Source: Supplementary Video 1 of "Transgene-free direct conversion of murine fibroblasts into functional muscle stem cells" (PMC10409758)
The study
The authors treat mouse embryonic fibroblasts with the muscle transcription factor MyoD, supplied as repeated transfections of synthetic mRNA instead of a viral vector, together with three small molecules: Forskolin, RepSox and CHIR99210 (F/R/C). They test what cells this yields; the intended product is called induced myogenic progenitor cells (iMPCs).

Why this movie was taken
It is part of the basic description of clones made this way. Colonies were picked by hand and propagated in medium with F/R/C; this is one such clone at passage 3. The legend says only "MyoD+F/R/C"; the main text indicates MyoD mRNA. It is a single grey-scale field of living cells by transmitted light (it looks like phase contrast, but the method is not stated for this movie). No fluorescent marker is shown, so brightness reports no protein. There are 127 frames of 1200 by 1200 pixels. No clock or scale bar is visible in the frames seen, and the frame interval and total duration are not given.

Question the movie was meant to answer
What do the cells of this clone look like, and what, if anything, changes or moves in the culture during the recording?

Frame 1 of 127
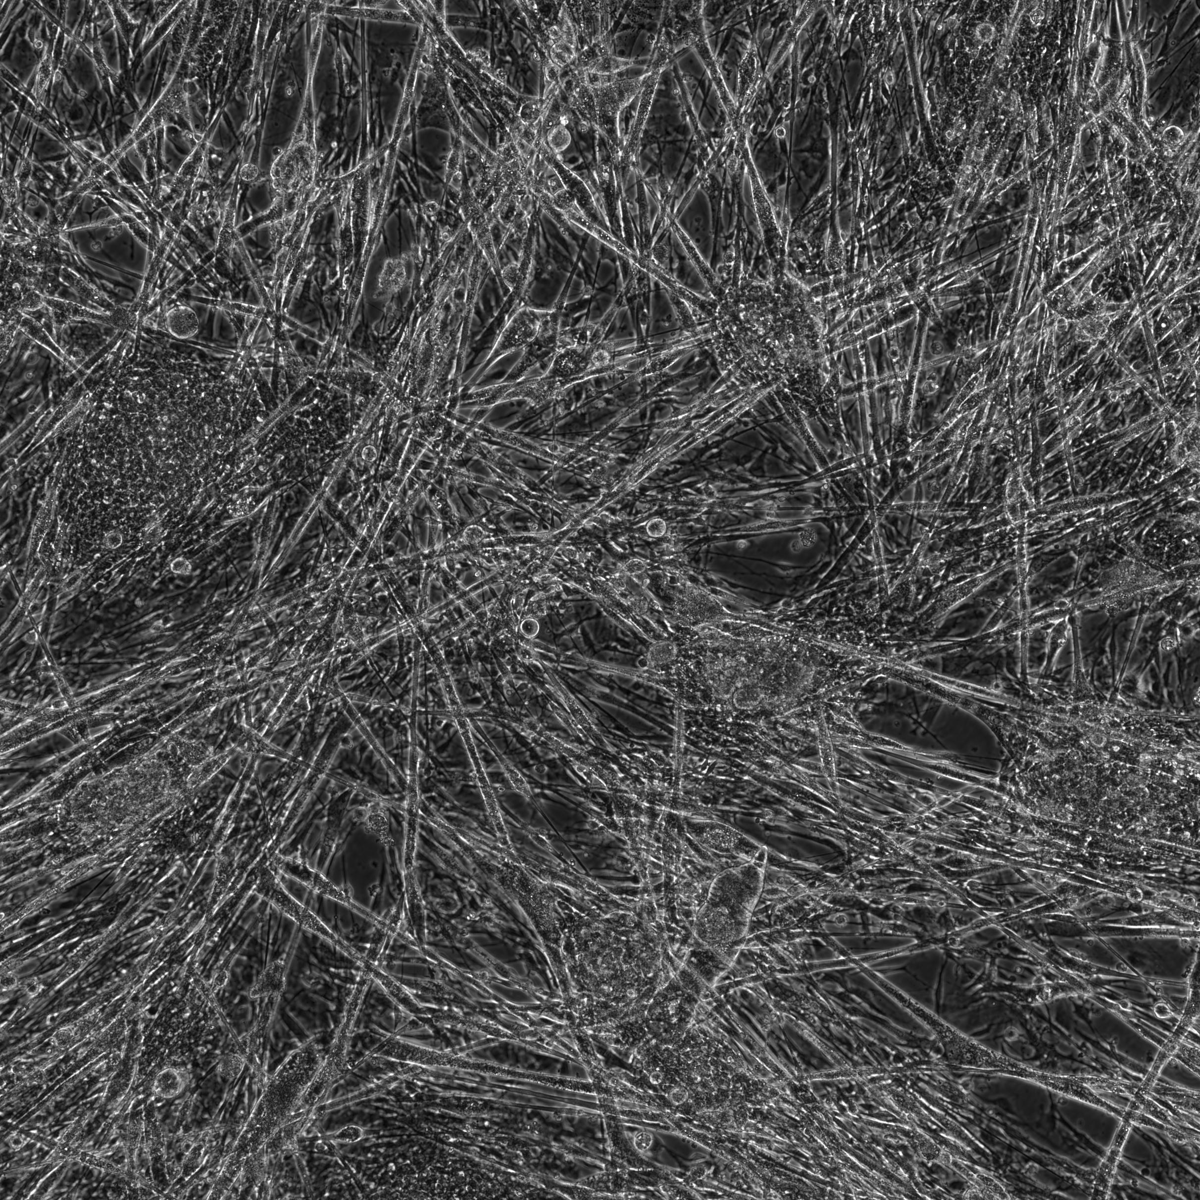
This clone began as fibroblasts that were pushed toward muscle, and by passage 3 it forms a dense, layered mat dominated by long, slender, fibre-like cells that look like myotubes. MyoD is a DNA-binding factor that can open and activate muscle genes in fibroblasts; in other work, MyoD alone tends to drive cells out of the cycle and into fusion. Forskolin raises cAMP, RepSox blocks TGF-β receptor signalling and the CHIR compound inhibits GSK3, activating Wnt signalling. Together they are thought to keep a dividing progenitor pool alongside differentiating muscle.

The fibres run straight with near-parallel edges, gather into bundles and cross at different depths, as expected if myoblasts had aligned and fused end to end, although nuclei and striations are too poorly resolved here to prove fusion. Granular, broader patches interrupt the bundles and may be wide myotube sacs or clustered cells. A few rounded bodies could be loosely attached progenitors, dividing cells or dying ones, and smooth gaps remain between bundles.

A single frame shows form, not function. The test is whether these fibres twitch, which would require working excitation, calcium release and sarcomeres, or whether cells mainly migrate, divide or fuse.

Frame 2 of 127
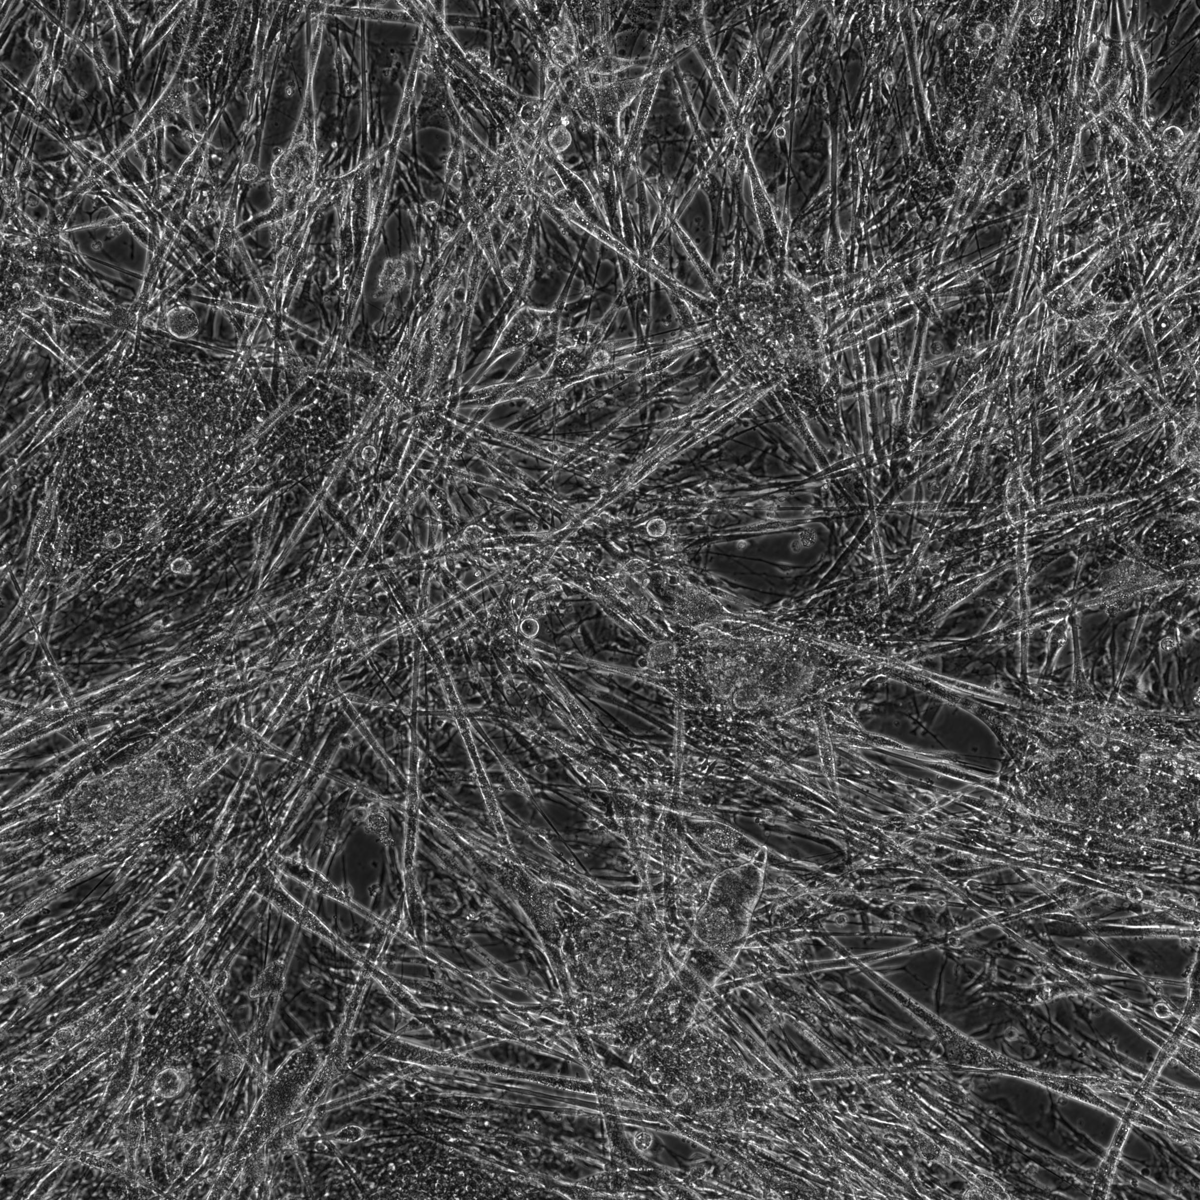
Many fibres relax over this one step, so the culture was caught in the middle of a contraction. Bundles scattered over the field slide back together: the fan of crossing fibres beside the granular patch, the fibre-rich cluster at the edge of the field and several bundles between the gaps. The shift is a small fraction of a fibre's width. The smooth gaps, most isolated rounded cells and many intervening fibres stay put, so neither the stage nor the focus moved.

Fast return at separate sites is what relaxing muscle would do. In myotubes, calcium is pumped back into the sarcoplasmic reticulum, myosin lets go of actin, and stretched attachments and neighbours pull the fibre back to length. A passive recoil after some disturbance would look similar in a single step, so a repeat is needed to call this a twitch.

Migration, division and fusion usually take many minutes to hours, and none is visible between these two frames.

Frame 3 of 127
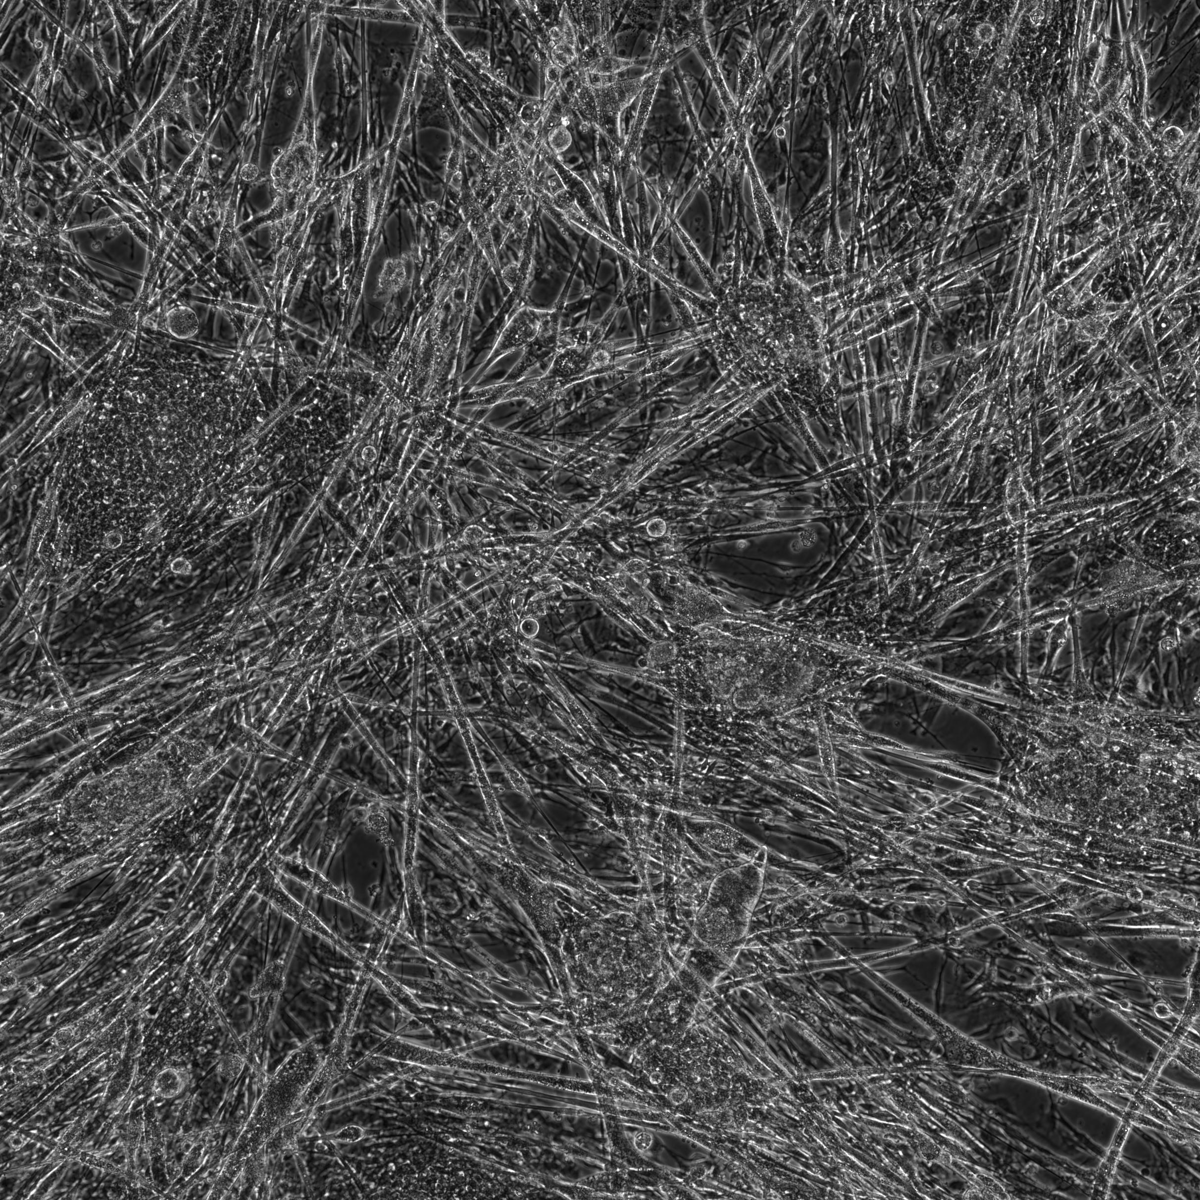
The fibres that were sliding back finish relaxing and the culture reaches rest. The fan beside the granular patch and the other bundles that moved in the previous step make only a last, slight return, and the granular sac, the gaps and the rounded cells hold their places.

A large fall in displacement between frames 1 and 2, then a small remainder by frame 3, is the shape expected of muscle relaxation: most tension goes quickly as calcium is cleared, and the elastic mat settles last. The fibres end with their bundles and crossing points intact.

The time scale is also clearer. Over many minutes living cells usually ruffle their edges and shuffle granules, yet the fine texture of the sac is unchanged here. Frames are therefore probably close together in time, perhaps a second or less if this is a twitch. Such a recording suits contraction better than migration, division or fusion.

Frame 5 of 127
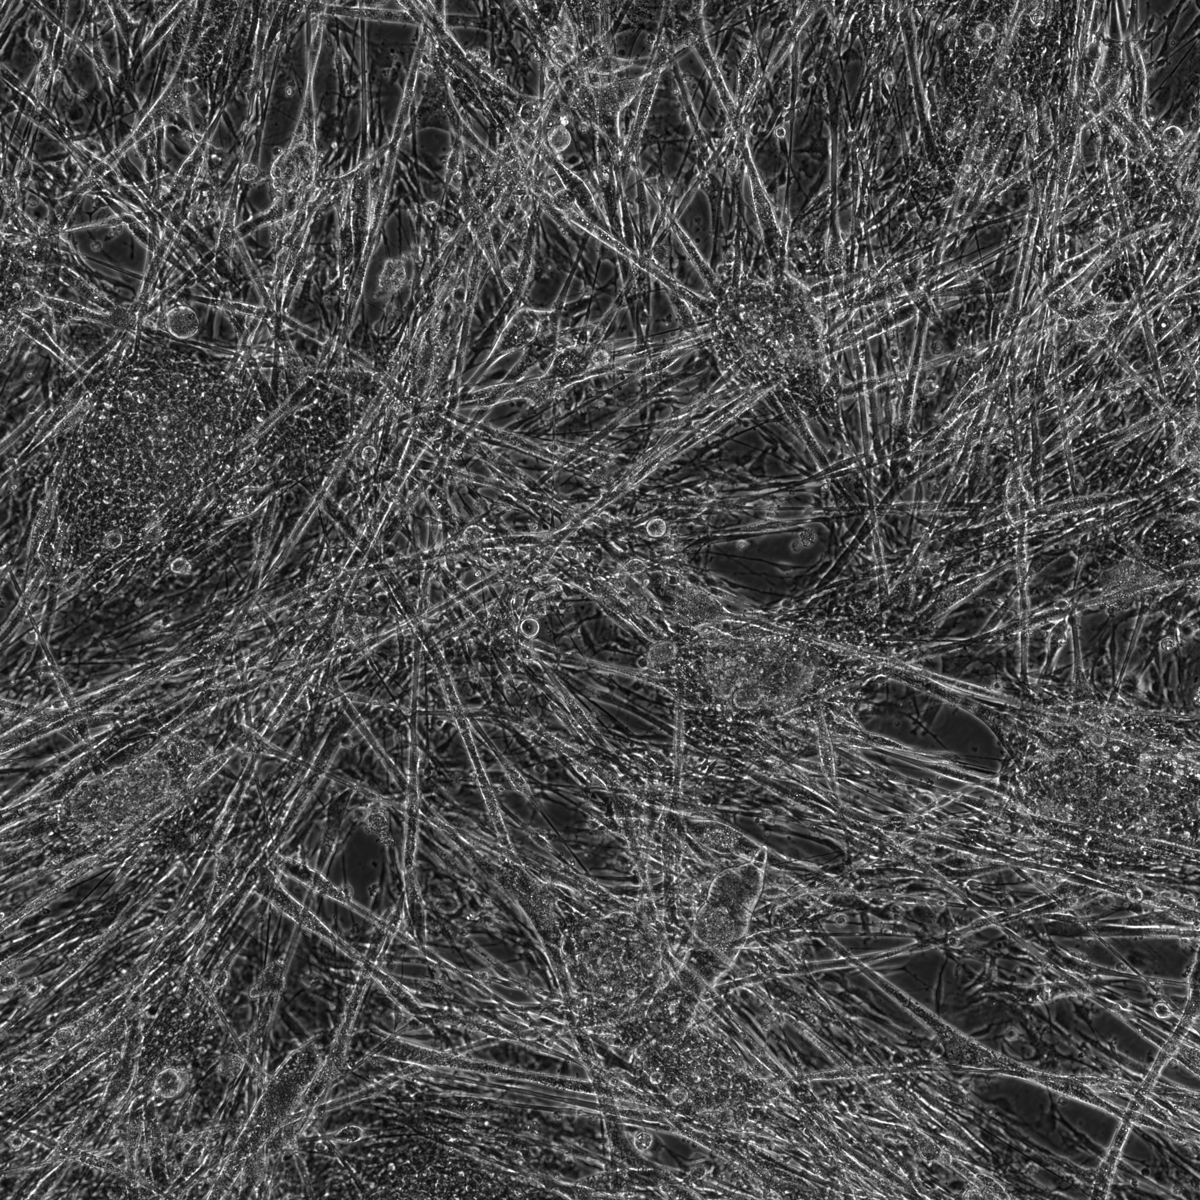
The fibres contract again: after a resting frame 4, bundles across the culture move together by frame 5. The strongest movement is in a short oblique bundle that crosses a stack of upright fibres, on the other side of the mat from the granular patch and its fan. The fan and the edge cluster have also begun to shift, while the gaps and most rounded cells do not, so this is neither stage motion nor refocusing.

A second movement of the same bundles, after a full return to rest, makes spontaneous twitching much the best explanation. Myotubes do this when the membrane fires, calcium leaves the sarcoplasmic reticulum and myosin pulls on actin. The simultaneous start at separated places suggests either that the fibres share an electrical signal or that one contraction pulls on many. In rat myotube cultures, bursts of electrical activity also occur together at sites across the dish, and electrical coupling or branching of the myotubes has been proposed (PMC5095645).

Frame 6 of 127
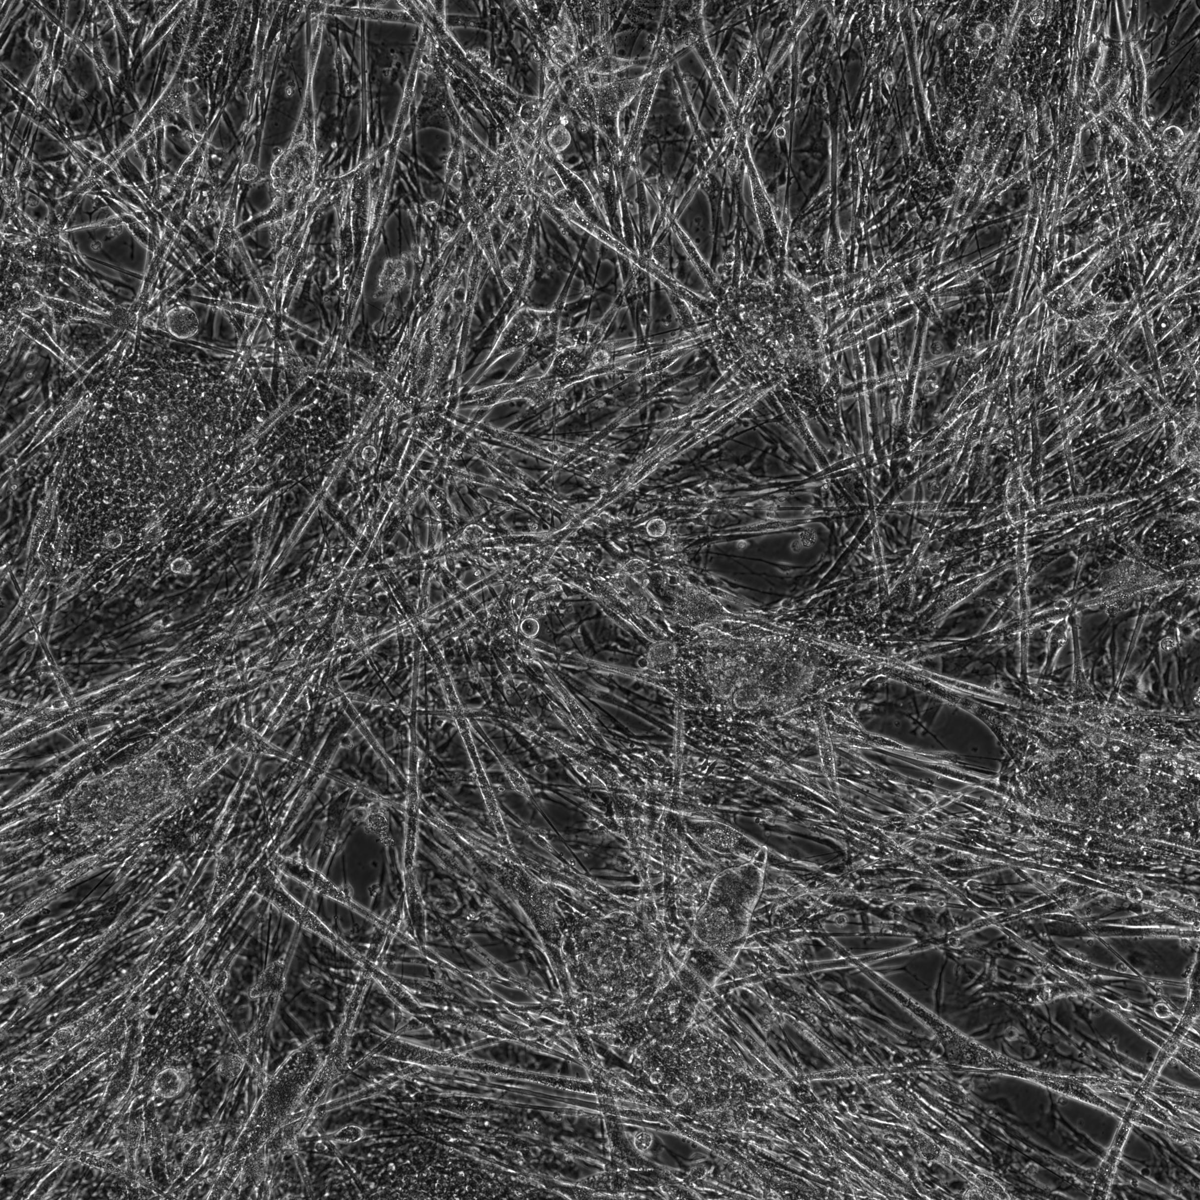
The twitch reaches its peak through most of the network, while the oblique bundle that moved most strongly one frame ago has already returned to rest. The fan beside the granular patch, the edge cluster and several bundles near the pointed sac are now at full displacement, covering about a fifth of the field. Most rounded cells, the small gap and many neighbouring fibres stay where they were.

The fibres therefore share a start but not a duration. The oblique bundle may clear calcium faster, be more mature, or simply have stiffer neighbours that pull it back sooner; form alone cannot separate these. Moving and still fibres lie close together in the mat, so contraction does not drag the whole sheet.

Much of the movement is sideways to the fibres, as expected when an anchored, slightly bent fibre tightens or is tugged by one that crosses it. Not every moving fibre need be contracting.

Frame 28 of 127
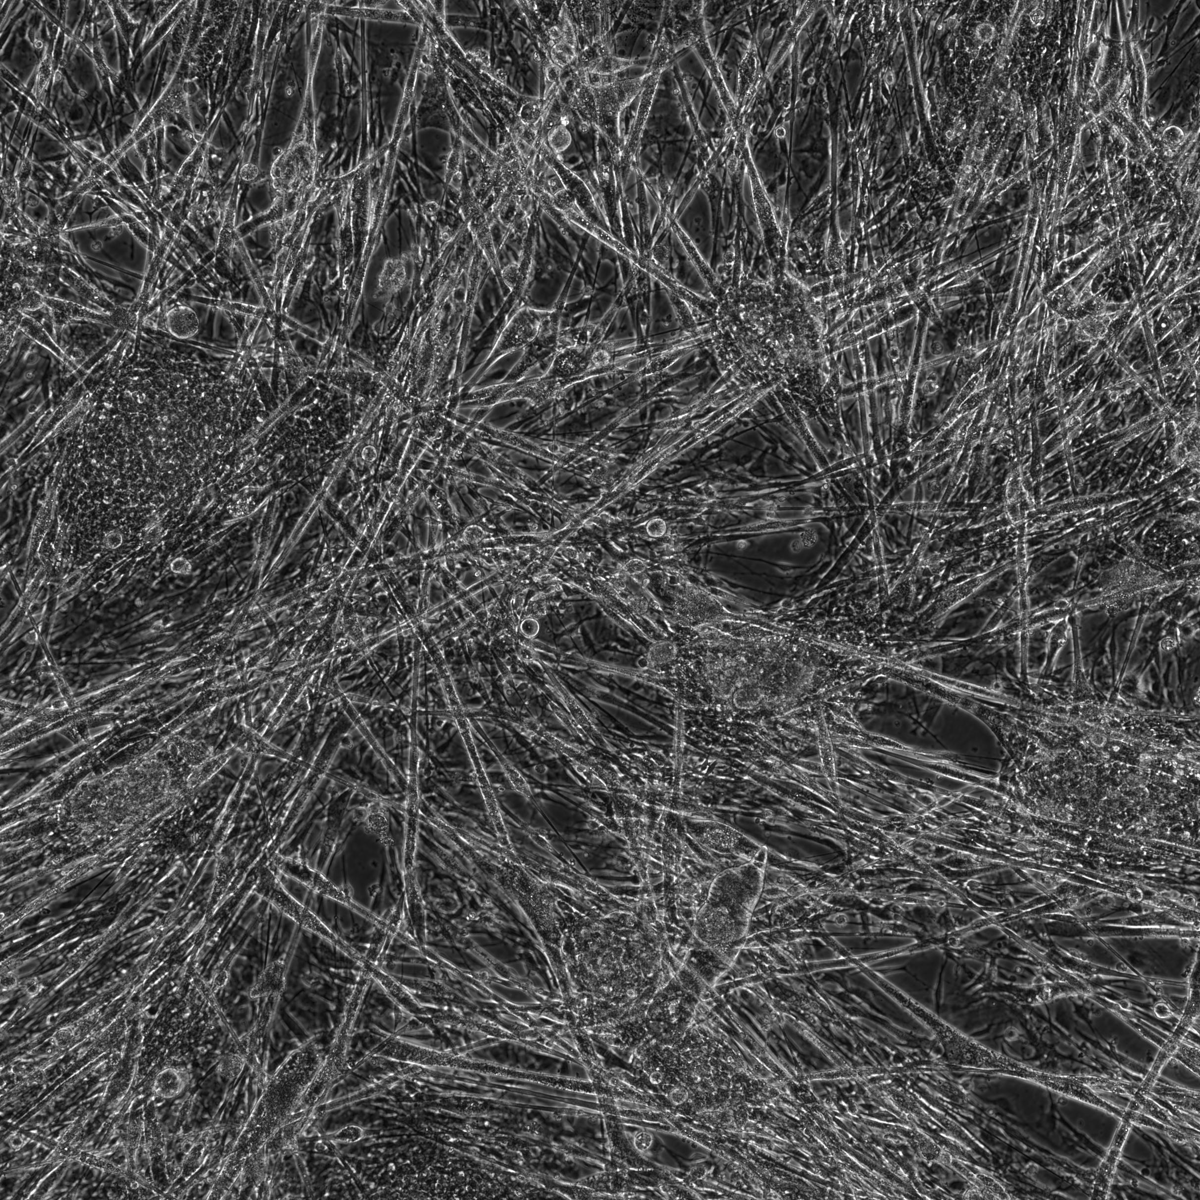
The clone beats rhythmically. The same network contracts around frames 11, 16, 22 and 27, every five to six frames, and at frame 28 it is relaxing from the last beat. The fan beside the granular patch, the edge cluster and the oblique bundle take part each time, and return to the same place between beats, so no shortening is retained.

Other fibres keep their own timing. A tangle around a round granular cell in the middle of the mat contracts at frames 7–8, 12–13 and 17–19. Two long bundles flanking the pointed sac move together around frames 12 and 18. The long bundle that leaves the fan between the granular patch and the small gap makes one large contraction at frames 22–24.

The culture therefore holds at least one regularly paced network and several sporadic groups. Probably the network shares a pacemaker or is electrically coupled, while the others have a higher threshold. I see no division, migration or fusion.

